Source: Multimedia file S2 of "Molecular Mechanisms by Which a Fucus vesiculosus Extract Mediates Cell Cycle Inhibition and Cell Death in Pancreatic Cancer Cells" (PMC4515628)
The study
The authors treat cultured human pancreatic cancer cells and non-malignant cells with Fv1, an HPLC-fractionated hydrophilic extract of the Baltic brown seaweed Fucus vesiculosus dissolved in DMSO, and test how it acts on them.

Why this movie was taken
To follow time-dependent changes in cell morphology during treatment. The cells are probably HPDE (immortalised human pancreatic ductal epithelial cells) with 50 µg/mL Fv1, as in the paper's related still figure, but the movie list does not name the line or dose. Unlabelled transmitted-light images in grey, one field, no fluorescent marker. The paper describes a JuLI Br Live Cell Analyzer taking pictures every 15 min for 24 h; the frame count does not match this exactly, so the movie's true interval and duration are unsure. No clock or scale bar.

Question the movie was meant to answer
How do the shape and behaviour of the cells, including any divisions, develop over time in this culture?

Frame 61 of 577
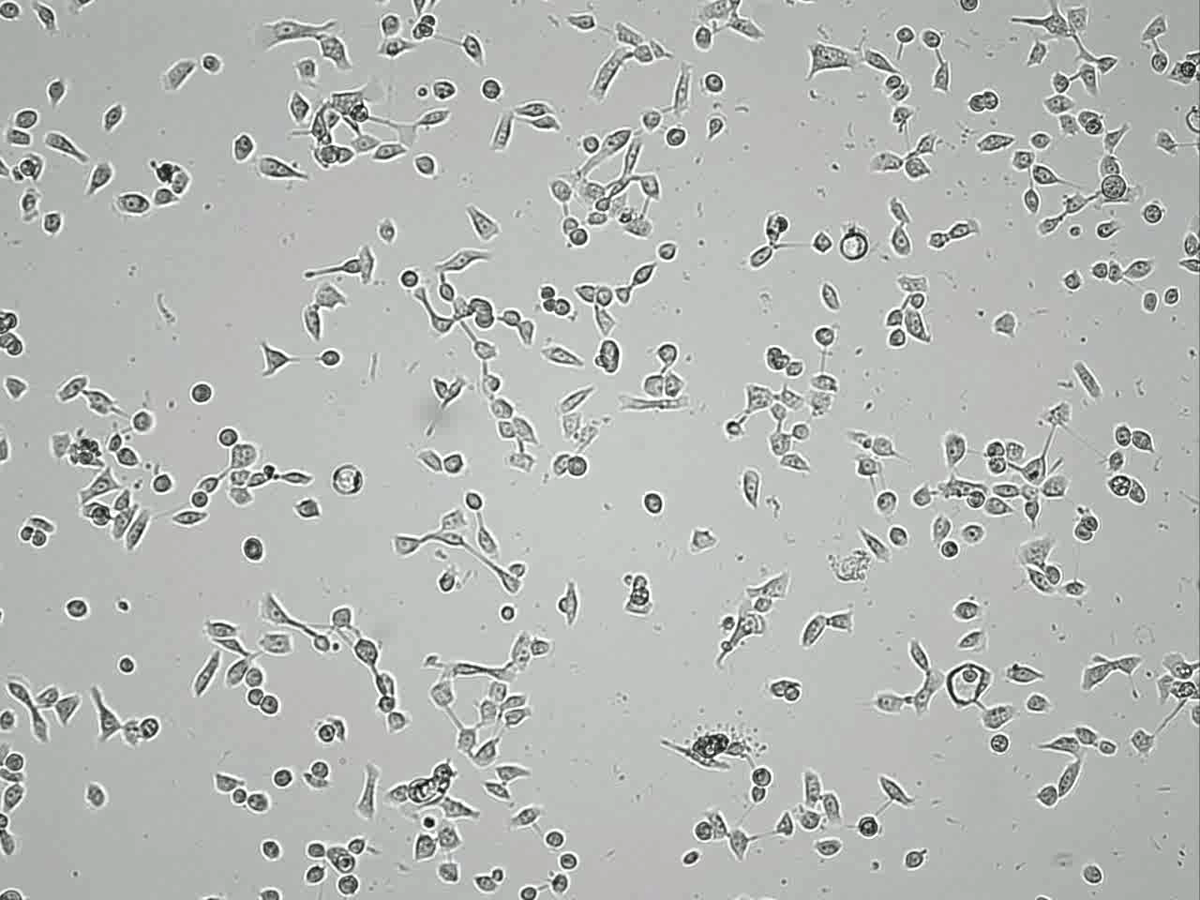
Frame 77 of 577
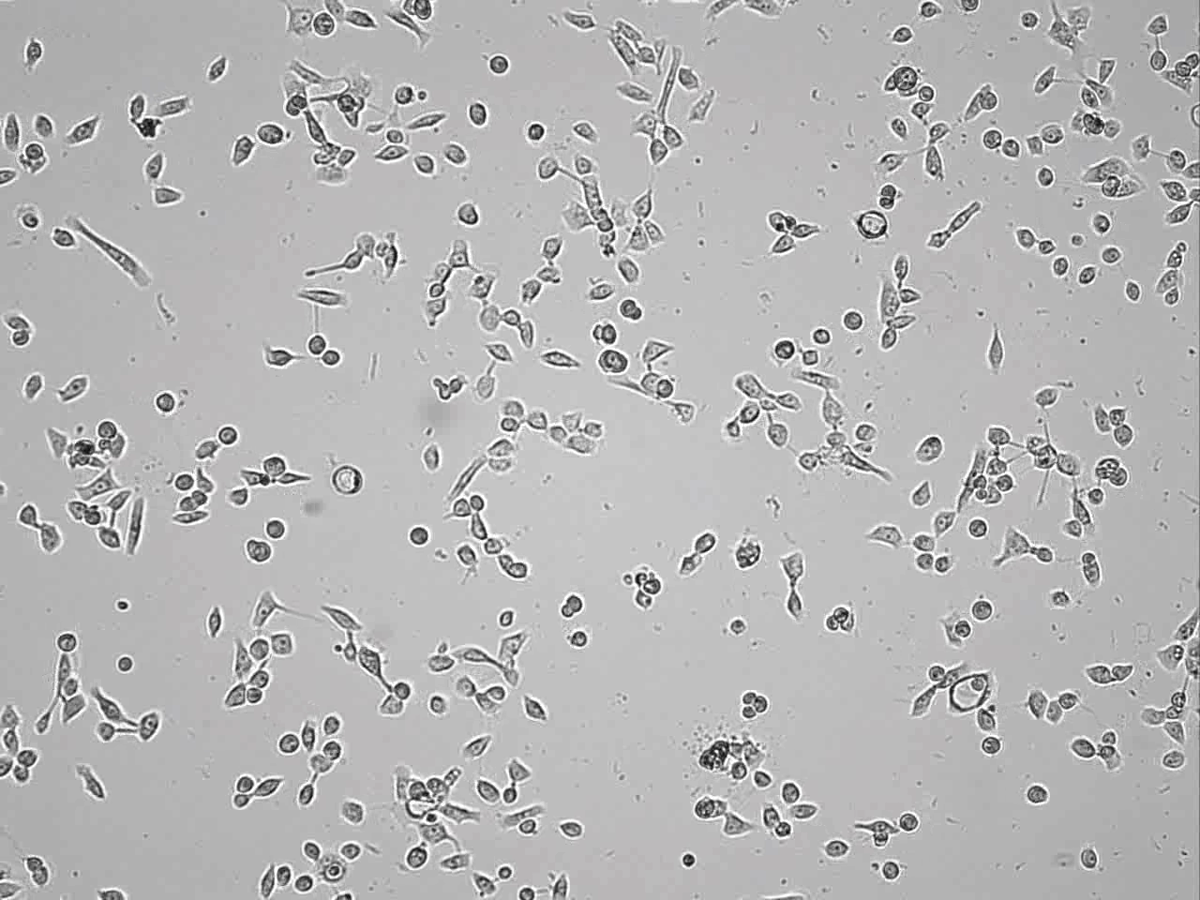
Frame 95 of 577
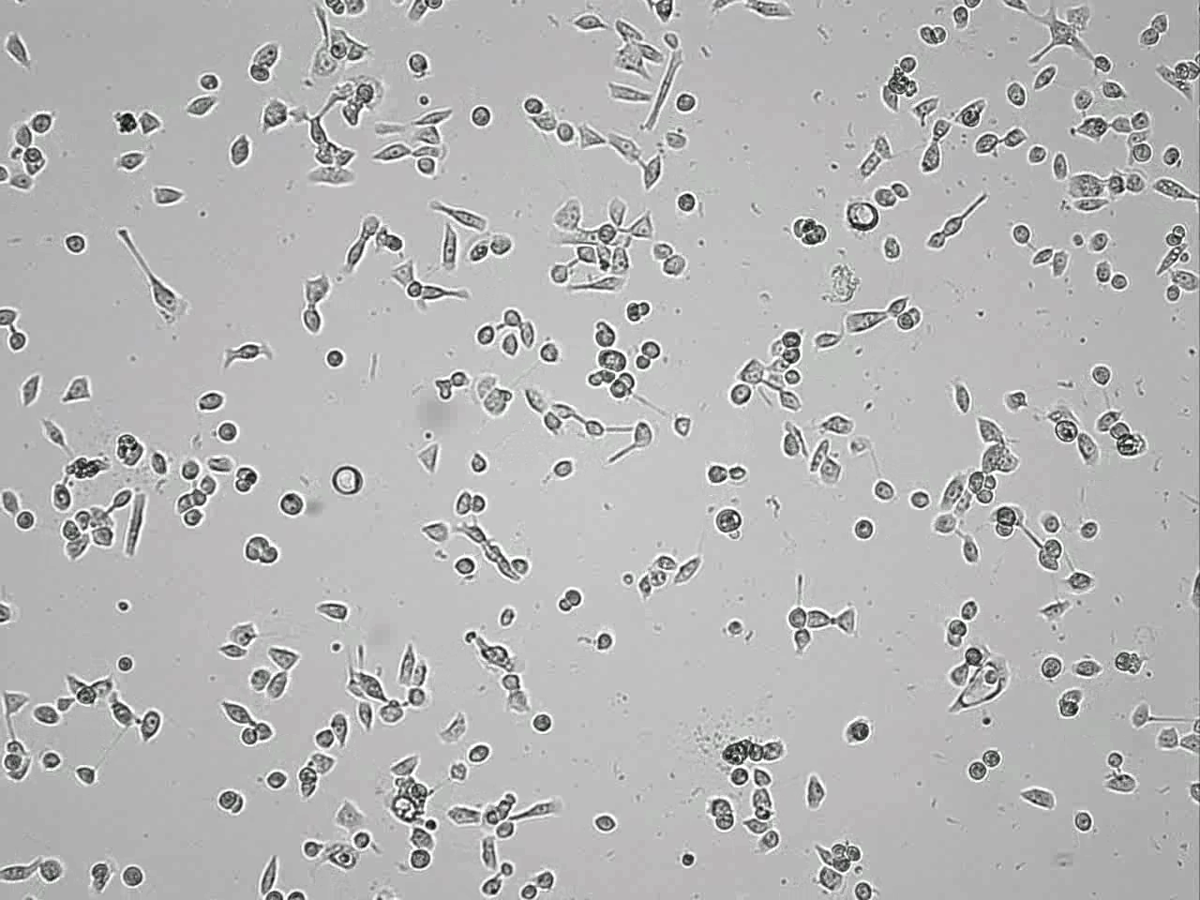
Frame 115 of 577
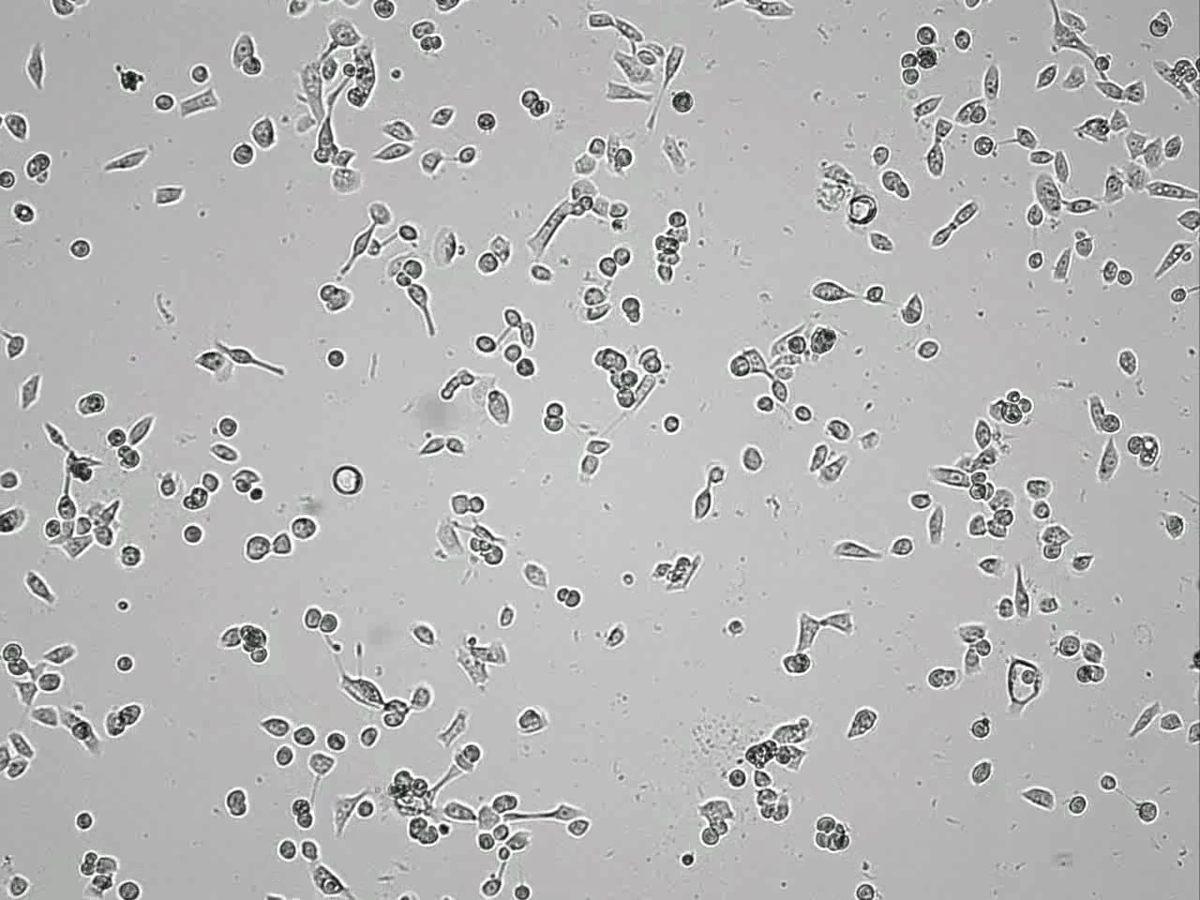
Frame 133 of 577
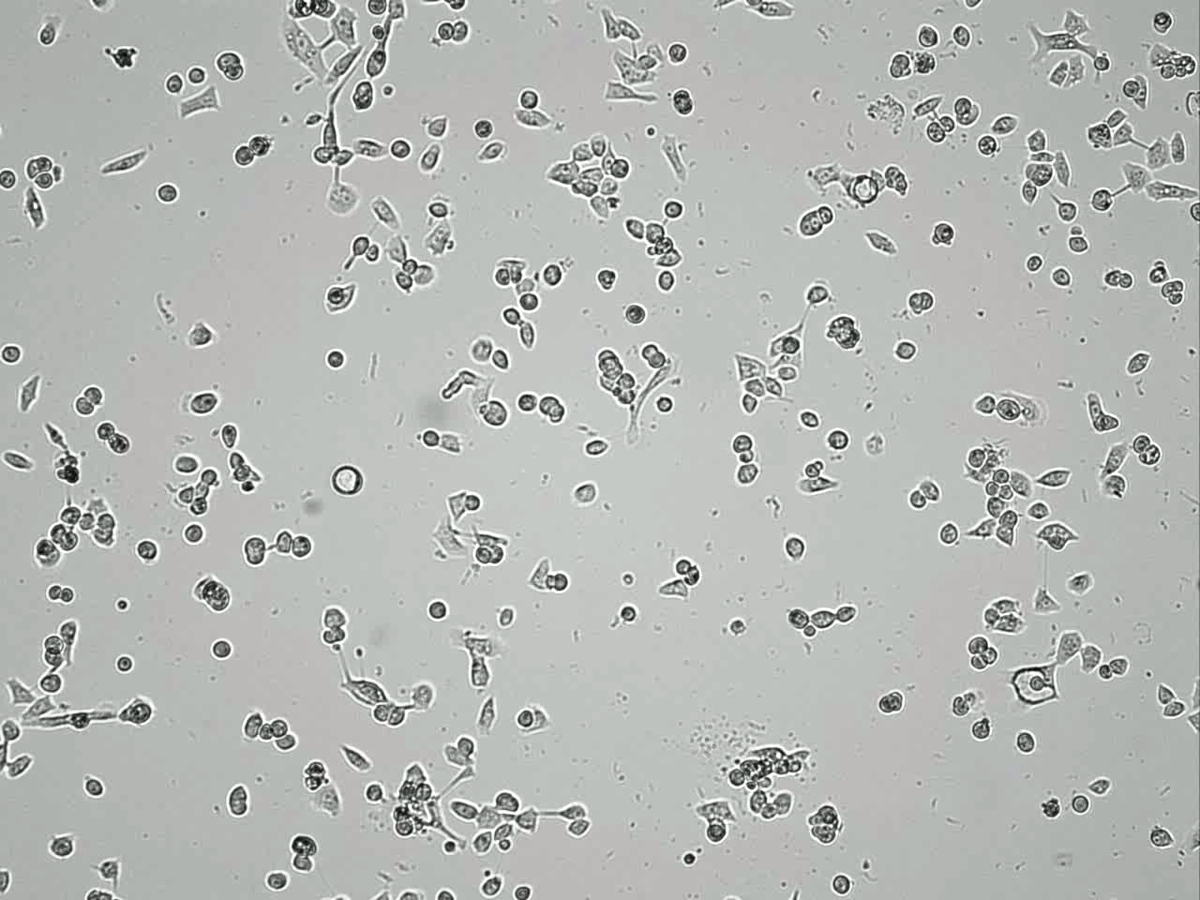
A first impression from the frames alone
Furrows form repeatedly, then regress to one cell. Frames and notes: in nine followed events a smooth round cell furrows into two equal halves, which close into one body within about 3-9 frames. Some of these respread as a single cell, and the event near frame 311 shows a visible neck throughout. Some cells first show a metaphase-like bar. Established: adhesion to the substrate supports furrowing and abscission in other adherent cells. Inference: chromosome alignment and ring assembly largely work, while furrow stabilisation or abscission fails and probably leaves binucleate cells. The background mentions divisions but not this failure mode. The cause is open: poor grip, a direct effect of Fv1 on the contractile ring or midbody, or imaging stress.

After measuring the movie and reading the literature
Seaweed-treated cells start dividing, then re-fuse
In one movie of cells treated with a seaweed extract, all 19 isolated cells whose division could be followed after about 8 hours of filming pinched in two and closed back into one, while 36 of 37 readable divisions in the companion untreated-looking movie finished; the authors already show this in their Figure 3, with a cell from this very movie.

Three things cannot be tested here and come first. There is one treated and one control field, scored by eye and not blind. Nothing is labelled, so nuclei and the division machinery are not seen. The time of dosing and the control's interval are not given.

Within those limits the first reader was right that round cells pinch into two halves and close into one. I segmented all 577 frames, detected isolated round cells turning into doublets, and viewed each one frame by frame. After frame 30 there were 23 real furrows. Four met neighbours or left the field. The other 19 all became one body again, usually after about five frames. In the 16 whose outline stayed clean, the re-formed body had 0.92-1.15 of its earlier area, so I was not following one daughter by mistake. At least four then spread and crawled as one cell; others stayed round for hours and blebbed. Before frame 13, two cells divided fully and one regressed. After viewing every candidate to frame 74 I found no more clear early divisions, so an onset time cannot be claimed.

The companion movie grows to confluence. In a random 60 of its candidates I read 47 real furrows: 36 completed, one possibly regressed, and ten were unclear. Even if all ten had failed, that is 11 of 47, against at least 19 of 23 in the treated field. A targeted search shows a few more possible control regressions, so the event is rare there, not absent.

The description that best fits is failed cytokinesis after ingression. That Fv1 causes it is an inference, well supported by the control. Why it fails is untested: weak grip, a defect of the ring or midbody, or trapped DNA. Grip is not the whole story, because some failed cells respread at once; yet fibroblasts on soft gels do fuse after furrowing. General toxicity is also present at this dose: LDH release is about half at 24 h in Panc89.

The source paper reports the finding. Its text says treated cells showed a cleaving furrow, then rounded up and died without finishing cytokinesis. Figure 3 shows a furrow until 2 h 30 and one cell at 2 h 45. Those panels are frames 172-258 of this movie, same cell and neighbours, at 15 minutes per frame. This identifies the movie as the Fv1 one and makes it 144 h long, where the legend says 24 h.

What is left as new is arithmetic: how many cells fail, for how long, and how rarely the control does. It refines a published observation and needs labelled replicates to go further.

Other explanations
1. Two whole daughters overlapping: under 5% for the treated set. Against: full mother area in 16 clean cells and respreading as one cell. It does confuse some control cells, hence 10 unclear.

2. Poor substrate grip as a contributor: about 25%, untested. For: cells round up across the culture; fibroblasts on soft gels form a bridge, then fuse. Against: some failed cells respread within 1-6 frames.

3. Light damage or poor culture: about 7%. Against: the control grows to confluence. Exposure per frame is unknown in both.

4. DNA trapped in the furrow: about 20%, open; no DNA label.

5. Chance contact of two cells: under 3%; each event starts from one isolated round cell.

(2 and 4 are possible causes of the failure and can coexist with the description.)

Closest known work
PMC4515628 (opened; source) is the nearest: same movie, same cell, same reading. Left over: counts and durations only.

PMC4571092 (opened): fibroblasts on soft gels ingress, stay bridged, then fuse; about 23% fail. Same outcome; different cause, cell type and rate.

PMC8307049 (opened): F. vesiculosus fractions change S or G2/M by flow cytometry; passages found do not describe failed cytokinesis.

PMC5058720, PMC3741384, PMC5823655, PMC554097: abstracts only, not opened; adhesion needed for abscission, and tetraploidy arrest.

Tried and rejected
First detector (139 events) mostly caught shape changes of crawling cells. The automatic regression rule was unreliable (it missed clear treated regressions, e.g. frames 82, 94 and 310, and flagged crawling cells), so its rates were not used; outcomes were read by eye. My first control figure (about 41 furrows in 66, '1-2%') was an estimate and is replaced by the counted sample in a check. A sharp switch in time was considered and dropped: too few early cells, no clear furrows between about frames 13 and 30. Nuclei could not be counted. A check gave no output and a check failed; neither was used.

